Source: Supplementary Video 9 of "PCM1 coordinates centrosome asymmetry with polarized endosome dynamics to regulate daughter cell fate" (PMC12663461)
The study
The authors ask how the centrosome and endosome protein Pcm1 bears on the division of RGPs, the neural stem cells of the embryonic brain, and on what their daughter cells become. They use live imaging, pcm1 knockdown and knockout, and expansion microscopy.

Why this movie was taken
It is one of three example recordings (Videos 8-10) from the clonal analysis, in which single labelled RGPs are followed in living Tg[HuC-GFP] embryos. H2B-mRFP (red) marks nuclei, sparsely, from mRNA injected into one blastomere at the 16-32-cell stage. HuC-GFP (green) marks neurons; Par-3-GFP is also green, on the apical side. The supplement does not say whether this embryo received control or pcm1 morpholino. Single panel after a title card; arrows show basal (up) and posterior (right). White outlines are the authors'. Each frame is a projection of 10-15 planes 1 µm apart, scanned every 6 min from 20 to 36 hpf; the printed clock is in minutes. Scale bar, if shown, 10 µm.

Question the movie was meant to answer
When a single labelled RGP is followed over many hours, does it divide, and does any resulting cell switch on the neuronal marker?

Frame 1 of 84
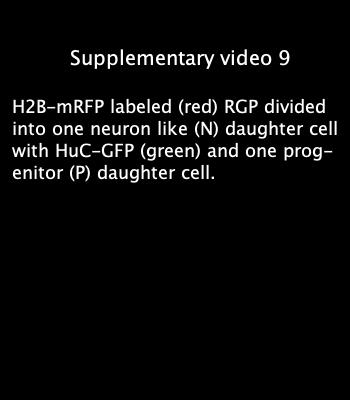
Radial glia progenitors are the stem cells of the embryonic zebrafish forebrain: long cells that span the neuroepithelium from the apical ventricular surface, where Par-3 is concentrated, to the basal side. In this tissue their nuclei are known to travel along that axis with the cell cycle and to divide at or near the apical surface. A division can yield two progenitors, two neurons or one of each, and the asymmetric outcome lets the brain add neurons without exhausting its stem cells. Earlier work ties the choice to unequal inheritance of Notch-carrying endosomes and polarity proteins; Pcm1, at centrosomes and endosomes, is a candidate link.

H2B-mRFP will mark chromatin in a few cells, so one progenitor and its daughters can be followed through mitosis. HuC-GFP should appear only once a cell commits to being a neuron, and because GFP must be made and mature, it will lag behind that decision.

No cell is visible yet, so the state of the progenitor is unknown. The title card gives the authors' reading, one neuron-like and one progenitor daughter, which the frames must support. With the morpholino treatment unstated, one clone cannot reveal what Pcm1 does.

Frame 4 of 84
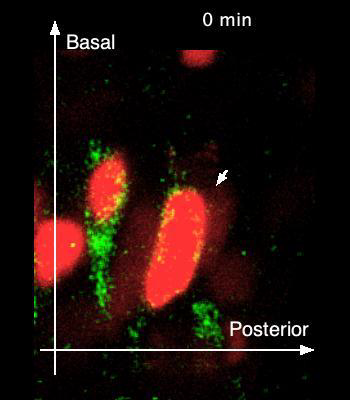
The arrowed progenitor starts the recording in interphase: its H2B-mRFP fills one smooth, unbroken nucleus, drawn out along the apicobasal axis as expected in a crowded pseudostratified epithelium where cells are squeezed into narrow columns. The nucleus is long and even rather than rounded or lumpy, so division is still to come, but the signal is too saturated to show chromatin texture or cell-cycle phase.

Just anterior, a cell with a smaller labelled nucleus has GFP around it and in a tapering apical extension. This is probably HuC-GFP in a young neuron that has not yet withdrawn its apical process, which would mean neurogenesis is already under way here; Par-3-GFP shares the channel and could contribute.

The progenitor itself carries only sparse GFP specks along its nuclear margin. They could be cortical Par-3, weak reporter, or a neighbour overlapping in the projection, so they set the baseline any later HuC rise must clearly exceed.

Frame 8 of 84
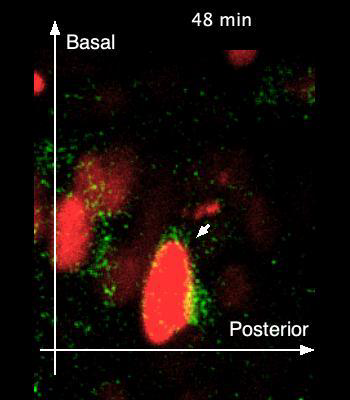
The progenitor is carrying its nucleus toward the apical surface, the migration that usually precedes mitosis in this tissue and, in other neuroepithelia, is a fast, directed step of G2. The apical end of the nucleus creeps forward while the whole nucleus stretches and narrows at 24-36 min; then, by 48 min, the basal end catches up abruptly and the nucleus shortens. The bright anterior neighbour makes no such shift, so this is not tissue drift. The shape change suggests a pull on the leading end, a push from behind, or both; actomyosin and dynein-microtubule forces are candidates that these markers cannot separate. Chromatin remains one smooth mass, so mitosis has not visibly begun.

GFP now abuts the nucleus's posterior side, but a patch lay there before the nucleus arrived, so Par-3 or an adjacent cell is as likely as HuC. The anterior GFP-positive cell dims in both channels, suggesting it is leaving the imaged depth rather than losing its reporter.

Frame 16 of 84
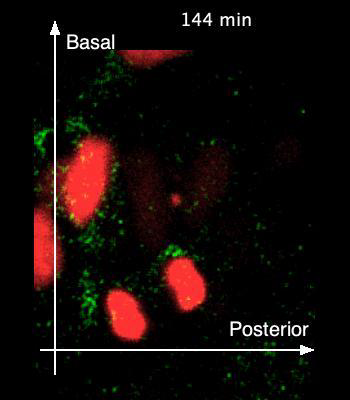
The progenitor divides, answering the first half of the question. Its nucleus stops advancing apically and has broadened by 96 min; at 108 min the H2B-mRFP outline turns lumpy, so the chromosomes have probably begun to condense. At 120 min the chromatin is about a quarter smaller and forms a tilted bar lying across the line along which it later splits, as a metaphase plate seen nearly edge-on would. By 132 min it is broader and irregular again, so the plate may have turned, though saturation hides its form. Twelve minutes later two compact, similar-sized chromatin masses lie well apart, so the spindle has separated the sisters in that short interval. Both are elongated across the line joining them, as late-anaphase or telophase chromatin would be. Cytokinesis cannot be judged without a membrane marker.

The division axis is oblique but mainly anteroposterior, leaving one daughter anterior and slightly more apical, the other posterior and more basal. Equal chromatin says nothing about equal fate.

GFP sits basal to the posterior daughter, but a similar cap lay over the mother, so it is not new HuC expression; its basal position also argues against apical Par-3.

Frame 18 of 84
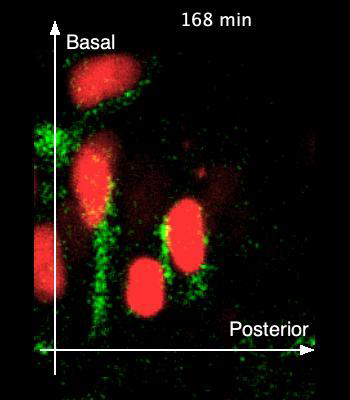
The sisters leave mitosis and rebuild interphase nuclei: the compact chromatin masses become smooth ovals that swell and realign with the apicobasal axis, as expected when chromatin decondenses and new envelopes import protein. Both nuclei move basally while nearby labelled nuclei stay put or shift apically, so this is not drift. The posterior nucleus goes farther, widening its initial basal lead, and looks larger. In other neuroepithelia, basal return can be active or a passive result of apical crowding; the head start could reflect the oblique division as much as fate.

GFP now flanks the posterior daughter and extends apically beside it, strongest between the sisters. Appearing within 24 minutes of chromatin separation, it is probably too early for newly made HuC-GFP; inherited protein, Par-3 or an overlapping cell is likelier.

Anteriorly, separate GFP patches join into a long apical process, probably a young neuron's. That could be one coming into the imaged depth rather than growing.

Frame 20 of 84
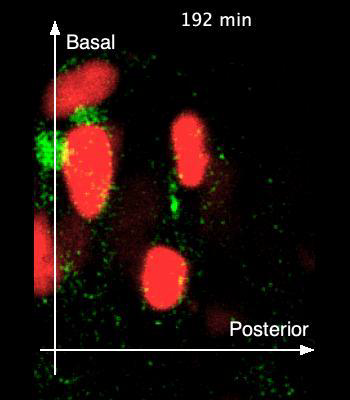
The sisters separate along the apicobasal axis because the posterior daughter's nucleus moves rapidly basally while the anterior one barely advances. The posterior nucleus travels slightly more than its own length in 24 minutes, mostly after 180 min. Neighbouring nuclei do not share this shift. Such acceleration, with the nucleus narrowing and becoming waisted, suggests active force or squeezing through a tight gap; passive displacement alone seems less likely. The anterior nucleus broadens instead, overturning the earlier impression that its sister's is larger, as nuclear expansion or reorientation could explain.

The basal lead does not mark the posterior daughter as the neuron. Progenitor nuclei also return basally, and after asymmetric neurogenic divisions in zebrafish and other vertebrates the more apical daughter usually differentiates while the more basal one stays a progenitor (PMC9174586). GFP beside the posterior daughter shrinks to a short streak with a bright spot just apical to its nucleus. Loss this quick argues against accumulating HuC-GFP; the spot could be Par-3 or part of a process.

Anteriorly, the long GFP process disappears as the nucleus there dims and a larger, brighter one appears, probably another cell entering the imaged depth rather than process retraction.

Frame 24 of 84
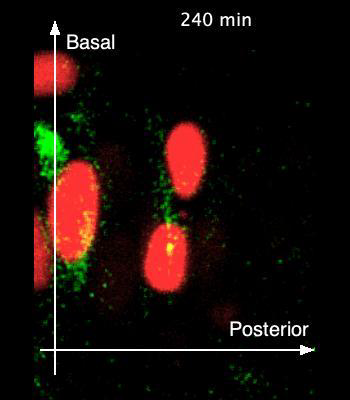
The sisters stop separating: the posterior daughter pauses after its basal sprint, while the anterior daughter makes a shorter basal move. The posterior nucleus holds until 216 min, then settles slightly apically, and its waist rounds out into a smooth oval, supporting a temporary squeeze through crowded tissue. The anterior nucleus advances mostly by 204 min, then holds, while the large labelled nucleus anterior to the clone moves apically, so common drift is unlikely. Both sisters have now moved basally, so the direction of nuclear motion does not separate their fates, although their unequal positions persist.

The bright GFP spot moves apically from between the sisters, mostly after 204 min, until it overlies the anterior nucleus. A faint GFP trail reaches back toward the posterior daughter, so the spot may lie in that cell's apical process, possibly carrying Par-3. However, projection could superimpose another cell. Neither daughter gains a broad cell-body signal, so HuC activation remains undemonstrated.

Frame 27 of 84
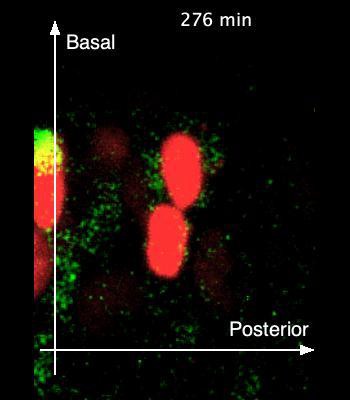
The sister nuclei now converge, reversing much of their earlier separation. The posterior daughter stretches a tapered tip apically by 264 min, and its basal end follows by 276 min. The anterior daughter stays nearly still until then, when its nucleus shifts basally and the two meet in the projection. Because they move in opposite directions, drift cannot explain this. Crowding and forces within each cell are both plausible, and such back-and-forth movement further weakens basal position as evidence of fate.

The GFP spot reaches the apical end of the anterior nucleus by 252 min and is then lost. Its continued apical course fits cargo or a Par-3 cluster moving within a slender process, although whose process remains unclear. By 276 min faint, speckled GFP flanks both sides of the posterior nucleus. This could be the first weak HuC-GFP in its cytoplasm, but similar transient signal appeared soon after division, so it must persist and strengthen. The anterior neighbour's far brighter GFP cap shows how modest it is.

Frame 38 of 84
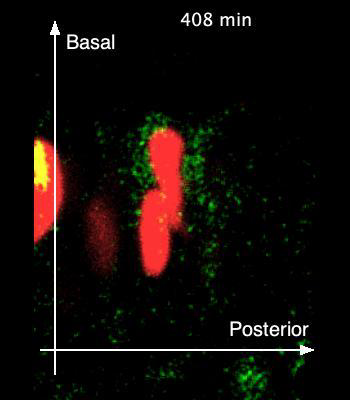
The sisters remain in interphase, over four hours after separating, and hold their basal–apical order while deforming around each other. The anterior daughter's nucleus tilts and narrows at 324 min, slides basally alongside its sister by 348 min, then drops back and rounds out at 360 min before lengthening again. Its reversals suggest jostling in crowded columns. The posterior daughter's nucleus instead tapers apically from 360 min, and by 408 min its basal bulb has a long tail beside its sister. A pull or a tight gap could do this, though the dimmer tip may belong to an overlapping nucleus.

HuC activation in the posterior daughter remains undemonstrated. Speckled GFP persists posterior to its nucleus and gathers into a separate patch by 336-348 min, while the anterior signal fades, then returns from 372 min; at 408 min GFP flanks and caps the basal end. This could be a cytoplasmic rim, but the nucleus itself stays almost free of GFP, which free reporter would be expected to enter. A second, brighter patch posterior to the sisters at 396 min shows that unlabelled GFP-positive cells or processes lie here, so neighbours are at least as likely a source. The apical sister lacks a comparable rim, but that does not prove it is a progenitor.

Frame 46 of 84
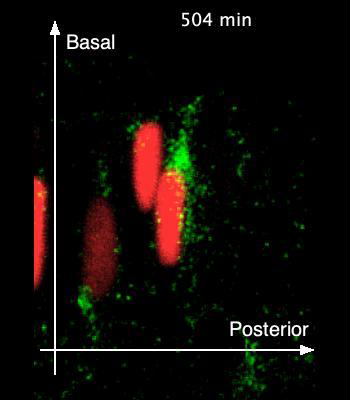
The sister nuclei swap their basal–apical order. The anterior daughter's nucleus climbs basally past its sister's tail from 420 min and draws level by 468 min. After 492 min the posterior nucleus drops apically while the anterior one moves basally, so tissue drift cannot explain the reversal. Both nuclei stay smooth and slender, and neither visibly re-enters mitosis. Nuclear height is therefore a poor readout of fate in this clone.

The GFP beside the posterior daughter probably belongs, at least in part, to another cell. It brightens along that flank until 468-480 min, nearly disappears at 492 min, then forms a bright wedge over the nucleus's basal end, tapering into a thin basal extension. This resembles neuronal cytoplasm and a process, but loss and recovery within 24 minutes suggest changing focal depth, and the signal overlaps only the posterior margin of the nucleus, never filling it. Unlabelled GFP-positive cells clearly do pass through: a second patch, posterior to the clone, slides apically by about half a nuclear length from 420 to 444 min and is gone by 456 min. The anterior daughter acquires no comparable signal; the patch between the sisters' basal ends fades.

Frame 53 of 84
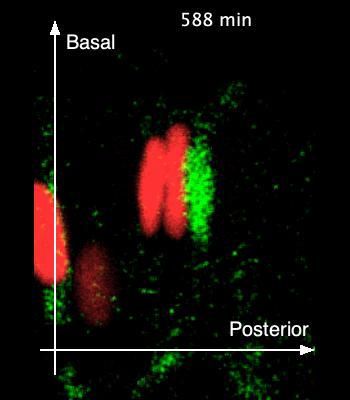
The sisters separate further, then draw level again. The posterior daughter's nucleus sinks apically until 528 min and stays low to about 552 min. By 564 min it has sent a narrow tip basally, and by 588 min its apical end has followed, leaving it level with its sister, which has moved apically. The tip-first squeeze and opposite motions again suggest forces within each cell plus crowding. Neither nucleus shows mitotic condensation.

Strong HuC-GFP-like signal now persists instead of flickering, and grows from a wedge into a filled, spindle-shaped body beside the posterior daughter, with a faint basal wisp. Something there is very probably a neuron, but probably not this daughter. From 540 to 576 min the GFP body shifts apically while the daughter's nucleus moves basally, and it overlaps only the posterior side of that nucleus, although free GFP normally enters nuclei too. An adjacent neuron without H2B-mRFP fits this well; off-centre cytoplasm of the daughter is a weaker alternative. The anterior daughter shows no comparable signal.

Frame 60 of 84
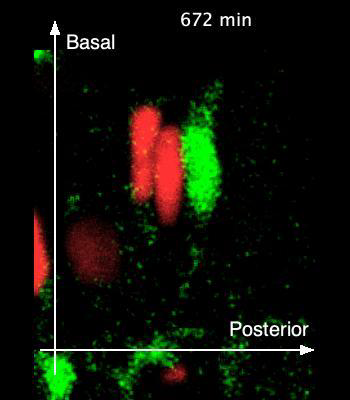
The strongly GFP-positive cell beside the clone now proves to be a separate young neuron, not the posterior daughter. Its body slides apically by 612 min while that daughter's nucleus moves basally; by 648 min a dark gap parts them. At 672 min they touch again, but GFP fills a broad body containing no visible H2B-mRFP, as expected if HuC-GFP occupies an unlabelled cell, nucleus included. Slender apical and basal extensions, seen together at 612 and 672 min, fit a neuron still spanning part of the epithelium.

The anterior daughter becomes the new candidate: from 624-636 min, about eight hours after division, GFP specks dot its nucleus, a small tuft caps its basal end and a thin trail runs apically from it. The specks are densest at 648-660 min, then thin as the trail fades by 672 min, so early HuC-GFP, Par-3 or an overlapping process all remain possible. The posterior daughter's nucleus stays clear once the neuron moves off it.

The sisters keep shuffling in opposite directions, the anterior nucleus rising basally as the posterior one sinks by 672 min. Neither shows mitosis.

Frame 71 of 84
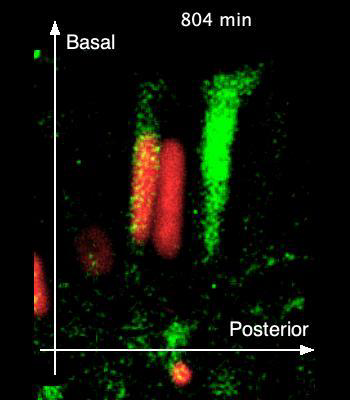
The anterior daughter is now probably switching on HuC, about nine and a half hours after its mother divided. GFP specks, sparse on its nucleus at 672-696 min, cover it by 720 min. They thin at 732-756 min without disappearing, strengthen to a peak at 792 min, then fall by about half at 804 min while staying well above the earlier level. An apical trail, clearest at 696-708 min, and by 780-804 min a basal one flank the nucleus, as expected if free GFP fills the nucleus and slender cytoplasm of a young neuron. Unlike the earlier flashes, this signal persists and follows the nucleus as it shifts. It is still uneven and, at 804 min, about a quarter as bright as the neighbouring neuron, so an overlapping process is not fully excluded.

The posterior daughter stays GFP-free, and from 780 to 804 min a widening gap separates it from the bright neuron. It may be the progenitor, but it has not divided and could simply be differentiating later.

The bright neuron's basal extension, already bent posteriorly at 672-732 min, fades at 744-756 min and is long again by 780-804 min. It may be extending, or simply returning to the imaged depth.

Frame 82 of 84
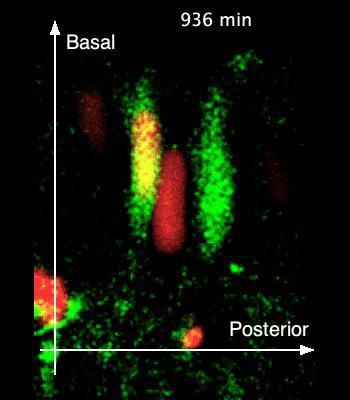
The anterior daughter has switched on HuC, which answers the second half of the question: one of the two sisters becomes neuron-like, about 13 hours after division. Its GFP dips at 816 min, recovers unevenly, then doubles between 900 and 912 min to dense signal through most of the nucleus, about as bright as the neighbouring neuron by 924 min. Cytoplasm is now outlined at both ends, with a long apical trail at 912 min. The nucleus's H2B-mRFP also brightens at 912 min, so part of that step may be better focus. The signal stays with the nucleus as it shortens and shifts basally, so an overlapping process is now unlikely. The neighbouring neuron dims slightly from 900 to 936 min, so a general gain in detection cannot explain the rise.

The posterior daughter remains GFP-free, even though the neighbouring neuron lies against it again from 828 to 900 min. The sisters thus differ in reporter state, as an asymmetric division would predict. Calling this one a progenitor still rests on absent HuC: it has not divided again and may differentiate later. The anterior nucleus ends more basal, as suits a neuron, but their earlier reversals make that weak evidence.

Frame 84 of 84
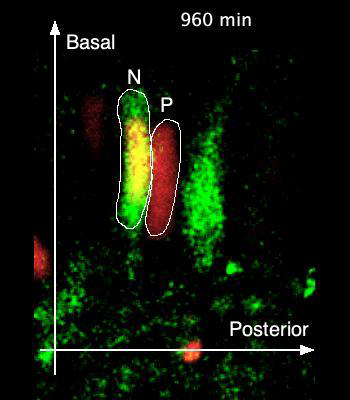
The clone ends as an asymmetric pair, almost 14 hours after division: the anterior daughter (authors' N) keeps its HuC-GFP, while the posterior one (P) has none beyond a few specks where they touch. GFP recedes from the basal part of N's nucleus at 948 min, then covers most of it again by 960 min at the highest level yet, with cytoplasmic signal at both ends and a faint apical trail. So brief a dip probably reflects changing depth or overlap rather than HuC loss. The trail suggests this young neuron may retain an apical process.

The posterior nucleus moves basally, more than halving the height difference by 960 min, so the reporter separates the sisters better than position does. P remains a progenitor by inference, having neither divided nor expressed detectable HuC; its H2B-mRFP keeps fading, so very weak reporter in it could also be harder to see if it lies near the edge of the imaged depth.

The neighbouring neuron stays visible and changes little. Neither the cause of the sisters' difference nor Pcm1's role can be read from this single clone of unstated treatment.

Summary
Radial glia progenitors span the neuroepithelium, move their nuclei along its apicobasal axis and divide to make progenitors, neurons or both. Here the labelled progenitor's nucleus moved apically, abruptly so by 48 min, and broadened by 96 min. Its chromatin turned lumpy at 108 min, formed a plate-like bar at 120 min and had separated into two similar masses by 144 min, along an oblique, mainly anteroposterior axis. Both daughters rebuilt interphase nuclei by 168 min and moved basally, the posterior one first and farther. They then converged by 276 min, drew level at 468 min, had swapped basal-apical order by 504 min and kept shuffling, often in opposite directions, so later nuclear height did not predict fate. A strongly GFP-positive cell beside the posterior daughter was an unlabelled neighbouring neuron: it moved against that daughter's nucleus and parted from it at 648 min. In the anterior daughter, GFP specks appeared from 624-636 min, covered the nucleus by 720 min, fluctuated, and became dense by 912-936 min. At 960 min this daughter was HuC-positive; its sister had neither divided again nor gained clear GFP.

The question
Yes to both parts: the progenitor divides once, and one daughter, the anterior, switches on the neuronal marker. Division is clear (frames 13-18). HuC-GFP onset is gradual and uneven but convincing by frames 80-84, because the signal fills the nucleus and the cytoplasm at both ends, moves with the cell and reaches the neighbouring neuron's brightness. The asymmetric outcome is only partly shown. P is called a progenitor because it lacks HuC and has not divided, which later differentiation could overturn. In the authors' two-neuron clone (Video 10), one daughter stayed GFP-free for roughly three hours after its sister lit up, then followed; here P has lagged by over five hours. P's H2B-mRFP is also dimmer at 960 min; if it lies at the edge of the imaged depth, weak GFP could be missed. Close contact between the sisters leaves slight doubt about tracking, although the anterior one stayed anterior throughout. Pcm1's role cannot be read from this clone.

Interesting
First, the sister nuclei repeatedly move in opposite directions and change order, often tip-first. In zebrafish retina, most interphase nuclear movement is random-looking and driven mainly by actomyosin (PMC2791877), with crowding contributing to the basal drift (PMC7538155). I am confident of the movement, not that the same causes act here; membrane and myosin reporters, with mosaic inhibition of myosin or dynein, would test it.

Second, HuC-GFP specks appear about eight hours after division, cover the nucleus at about nine and a half and are dense only at about thirteen. In Video 10 the first daughter showed GFP about four hours after division and the second after about seven. If typical, the delay would vary too much to be only the time GFP needs to be made and mature, so commitment itself may be slow or variable, perhaps through continued Notch signalling. With one clone of each kind, and focal depth affecting detection, this is a guess. A Notch reporter and timed Notch inhibition after mitosis could test it.

Third, the daughter that led basally after division became P and the more apical one became N. This matches the tendency reported after asymmetric neurogenic divisions in zebrafish and other vertebrates (PMC9174586), but one clone cannot establish a rule; scoring early order against fate across many clones would.

Fourth, a GFP spot moves apically past the anterior nucleus at about 192-252 min. It could be a Par-3 cluster or cargo in one daughter's apical process, or belong to another cell. My confidence is low; separately coloured Par-3, membrane and endosome markers, imaged faster in three dimensions, would identify it.

